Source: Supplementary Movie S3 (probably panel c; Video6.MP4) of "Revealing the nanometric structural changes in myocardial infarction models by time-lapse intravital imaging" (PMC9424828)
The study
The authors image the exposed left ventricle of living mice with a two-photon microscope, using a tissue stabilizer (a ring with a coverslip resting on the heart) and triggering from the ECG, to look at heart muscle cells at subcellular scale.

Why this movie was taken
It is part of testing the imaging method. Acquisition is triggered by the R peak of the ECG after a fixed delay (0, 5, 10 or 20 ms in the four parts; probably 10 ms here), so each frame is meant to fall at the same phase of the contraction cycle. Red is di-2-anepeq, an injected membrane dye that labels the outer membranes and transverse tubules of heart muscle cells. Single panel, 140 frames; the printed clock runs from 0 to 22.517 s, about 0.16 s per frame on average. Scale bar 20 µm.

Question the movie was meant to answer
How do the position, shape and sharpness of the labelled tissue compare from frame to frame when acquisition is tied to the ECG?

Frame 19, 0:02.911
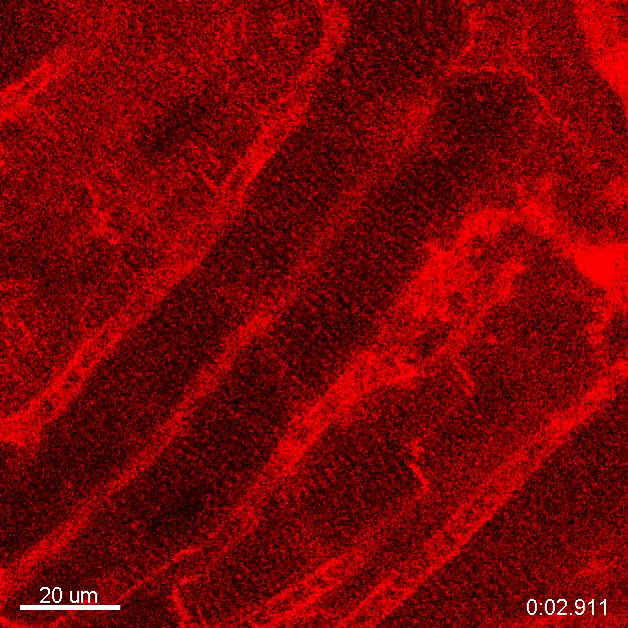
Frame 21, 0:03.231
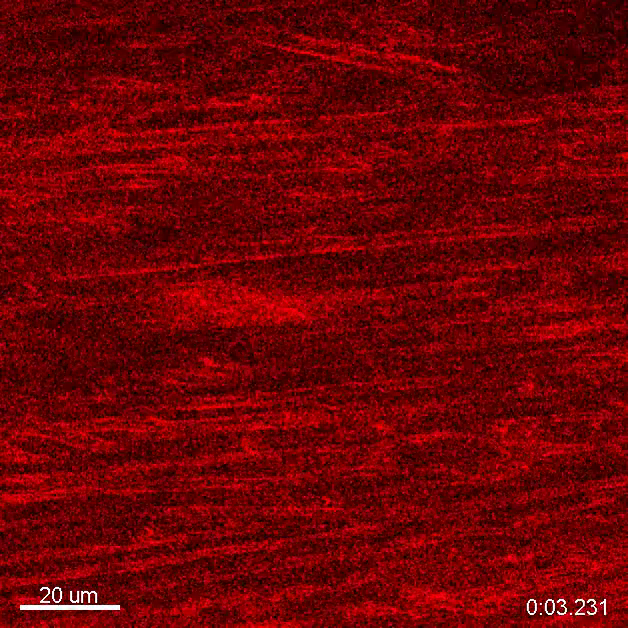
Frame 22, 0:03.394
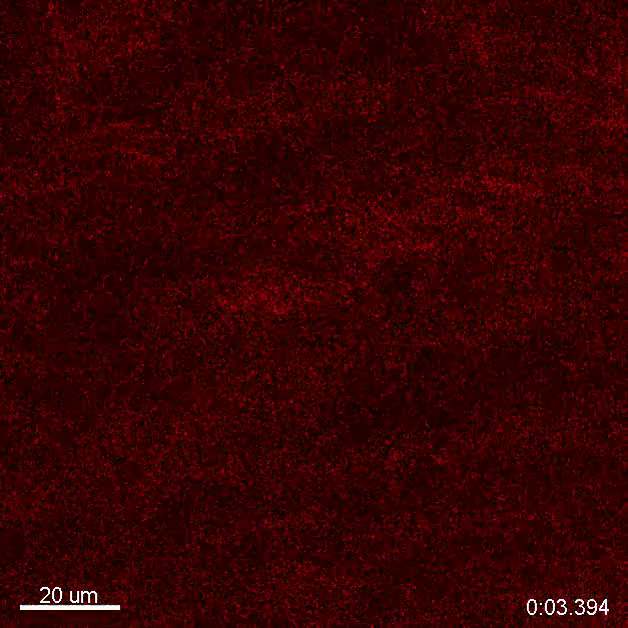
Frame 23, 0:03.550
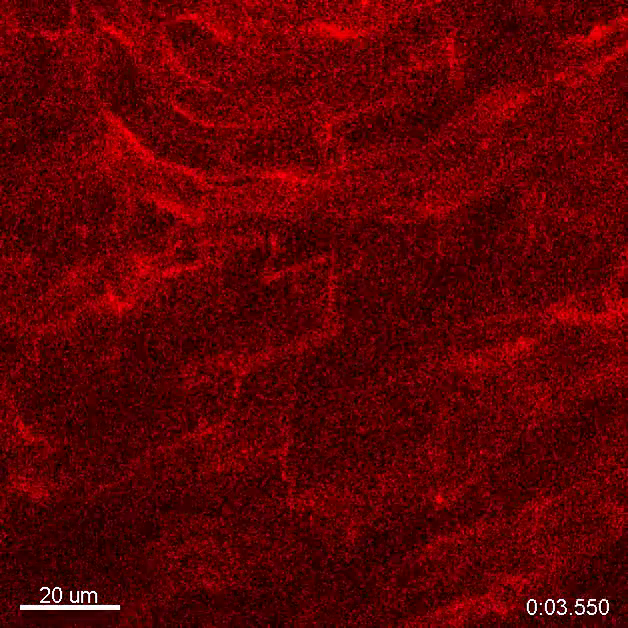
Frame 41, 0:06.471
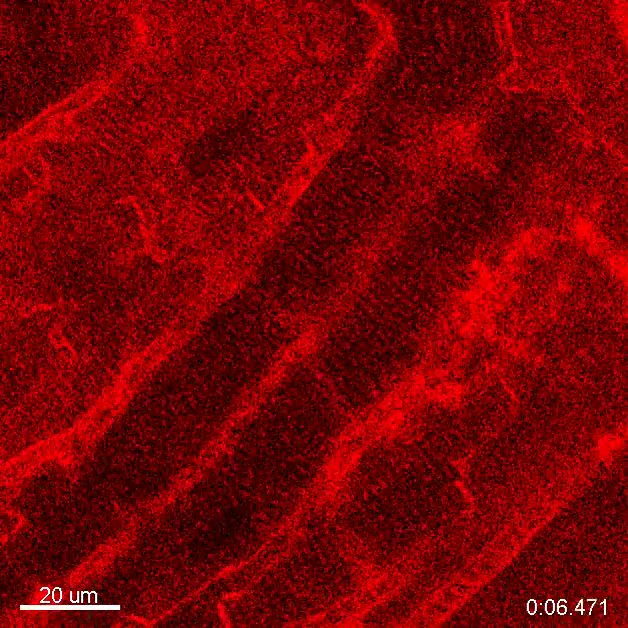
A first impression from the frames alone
Wall motion repeats about every 28 beats: the half-second rocking slips against the heartbeat, and one rhythm near 119-120 per minute could link rocking and blackouts. Seen: panels 28 frames apart look nearly the same, although 28 is not a multiple of the three-beat rocking. Examples are frames 4/32, 28/56, 36/64, 92/120, 96/124 and 100/128; the last two match within about 1 µm by eye, most others within several µm. The outward swing also falls on a different beat in each epoch. Taking frame number modulo 3, it lies on 1 before the first blackout, then on 2, 0, 1 and 2 after successive blackouts. Near 7.4-7.6 s the wall holds outward for two beats before the second blackout, so the slip seems to begin before the disturbance. Inference: the rocking is slightly longer than three beats (about 3.1) and loses one beat per blackout interval. Assuming one slip per interval, the blackout spacings of 28, 27, 28 and 33 beats give rocking periods of about 0.503, 0.505, 0.504 and 0.500 s. The late fifth blackout then needs only about a 1% change, because a slow beat between two rhythms is very sensitive to small rate changes. This weakens the notes' case for spontaneous gasps and for two separate respiratory rhythms. A rate near 120 per minute is plausible for a ventilated mouse, but no ventilator record is given.

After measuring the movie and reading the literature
Heart rocking is the ventilator, sampled once per beat
In four once-per-heartbeat movies of one field of a living mouse heart, the repeating rocking keeps a fixed rate of about 120 per minute, matching the paper's stated breathing-machine rate, while the blackouts every 4-6 seconds do not follow from that rhythm and may be the mouse's own breaths.

What cannot be tested comes first: there is no airway-pressure or muscle record, and the ventilator rate was never changed, so causes here are inferred. All counts come from four movies of one field, apparently one mouse.

The heart is photographed once per beat, so motion not tied to the heartbeat appears in disguise. The first reader saw that frames 28 apart look alike and that the outward swing hops to a different third frame from epoch to epoch. Both are in the pixels. Displacement is smallest at lags 3 and 28 (4.2 µm, against about 15 µm at 27 and 29), and the three late named pairs match to about 1 µm; earlier ones differ by 3-7 µm and one extra pair failed to register. The swing falls on classes 1, 2, 0, 1, 2. A hand-over before the blackout is clear in two of five epochs.

The rocking keeps clock time. Folded jointly, the five epochs fall on one curve of period 0.5014 s (R2 0.98; shuffles at most 0.20) through every blackout. In four of four movies the period is 0.501 s, 119.7-119.9 per minute, although the heart beats at 0.162, 0.167 or 0.173 s. The supplement gives 120 breaths per minute for surgery and a ventilator is drawn in the imaging set-up. Ventilation is therefore about 95% likely. Against it, three epochs taken alone with a one-harmonic fit prefer slightly shorter periods.

The proposed link to blackouts fails in the movie that can test it. In Video7 the heart beats almost exactly three times per breath, the swing stays on one frame class throughout, and still three of three blackout intervals are 27-31 beats. In the other three movies slip and blackout spacing roughly agree, which is why the idea was tempting; the exclusion rests on one movie with four blackouts.

Blackouts are mechanical events: two or three lost frames, then tissue 50-85 µm away drifting back over about ten beats. By eye, six of nine published ECG traces contain a noise burst with a baseline dip, though they are not simultaneous and mostly show a slower heart. Spontaneous inspiratory effort is my best guess, about 65%. Locking to the ventilator was not found: eight of 14 intervals are not whole breaths.

In the parts read, the paper does not discuss residual ventilator motion in these gated movies. The nearest opened work, PMC6079295, already sorts frames by both heartbeat and ventilator phase, and aliased respiration is known from fMRI. What remains is a modest caution: ECG triggering alone left about 18-23 µm of ventilator-rate motion in this field.

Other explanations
1. One rhythm near 119-120/min makes both rocking and blackouts as a beat (first reader): for, rough spacing match in 3 of 4 movies; against, Video7, 3 of 3 intervals, and consecutive lost beats where a strobe effect would hit every third frame. About 4%.
2. Rocking locked to three beats and reset by blackouts: for, it fits epochs 3-5 well (R2 0.94, 0.94, 0.86) and one-harmonic epoch periods lean that way; against, poorer in epochs 1 and 2 (0.63, 0.79), hand-over before the blackout in 2 of 5 epochs, and 2.89 beats per cycle in Video4/5. About 3%.
3. Cardiac alternation of period 3: against, constant clock period at three heart periods. Under 1%.
4. Blackouts as ventilator sighs on a fixed count of machine breaths: for, 6 of 14 intervals lie within 0.05 of 9 or 10 cycles; against, the other 8 are not whole numbers, and 18 onsets show no phase clustering (Rayleigh R 0.26, p about 0.29, onset known only to one beat). About 12%.
5. Blackouts as ectopic beats or lost triggers: against, frame times stay 0.14-0.18 s around blackouts in the main movie. About 5%. Any other cause, about 15%.

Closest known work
Nearest: PMC6079295 (opened, passages): two-photon imaging of the ventilated mouse heart, sorting image segments by ECG and ventilator phase, heart about 5 Hz and breathing 2 Hz. Same: ventilator motion is a separate phase. Differs: recorded and corrected there; here recovered from once-per-beat frames without a pressure record.
PMC4428079 (opened, passages): review; cardiac and respiratory motion add and both gates are needed.
PMC6230988 (opened, passages): respiration aliased by sampling interval in ventilated rat fMRI, less with muscle relaxant; same principle, different organ and fixed-clock sampling.
PMC6207786 and PMC7187339 (opened, passages): stabilised ventilated rat heart; review of gating. No beat-sampled slip seen in the passages.
Left as new: only the demonstration in this dataset.

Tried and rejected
Single-epoch periods are too loose to decide and lean short in epochs 3-5 with one harmonic. Two-harmonic fits have strong secondary peaks: 0.478 s in main (0.85), 0.530 s in Video4 (0.64), 0.529 s in Video5 (0.74), 0.503 s in Video7 (0.95); the first three are heart-rate-dependent aliases, 0.501 s is common to all four and is the best one-harmonic peak to within 0.001 s. Phase locking of blackouts to the ventilator was tested and not found. Directly sampled rocking was sought in Video2 and Video3: peaks near 1.1 and 2.2-2.3 Hz, not clearly 2.0 Hz, in records of 5-6 s with assumed frame rates; they do not support the reading and cannot test it. A check gave no output and was rerun as checks. No image data remain untracked for choice: frames within 9 beats after each blackout were left out of the final fits because of the large recovery drift.

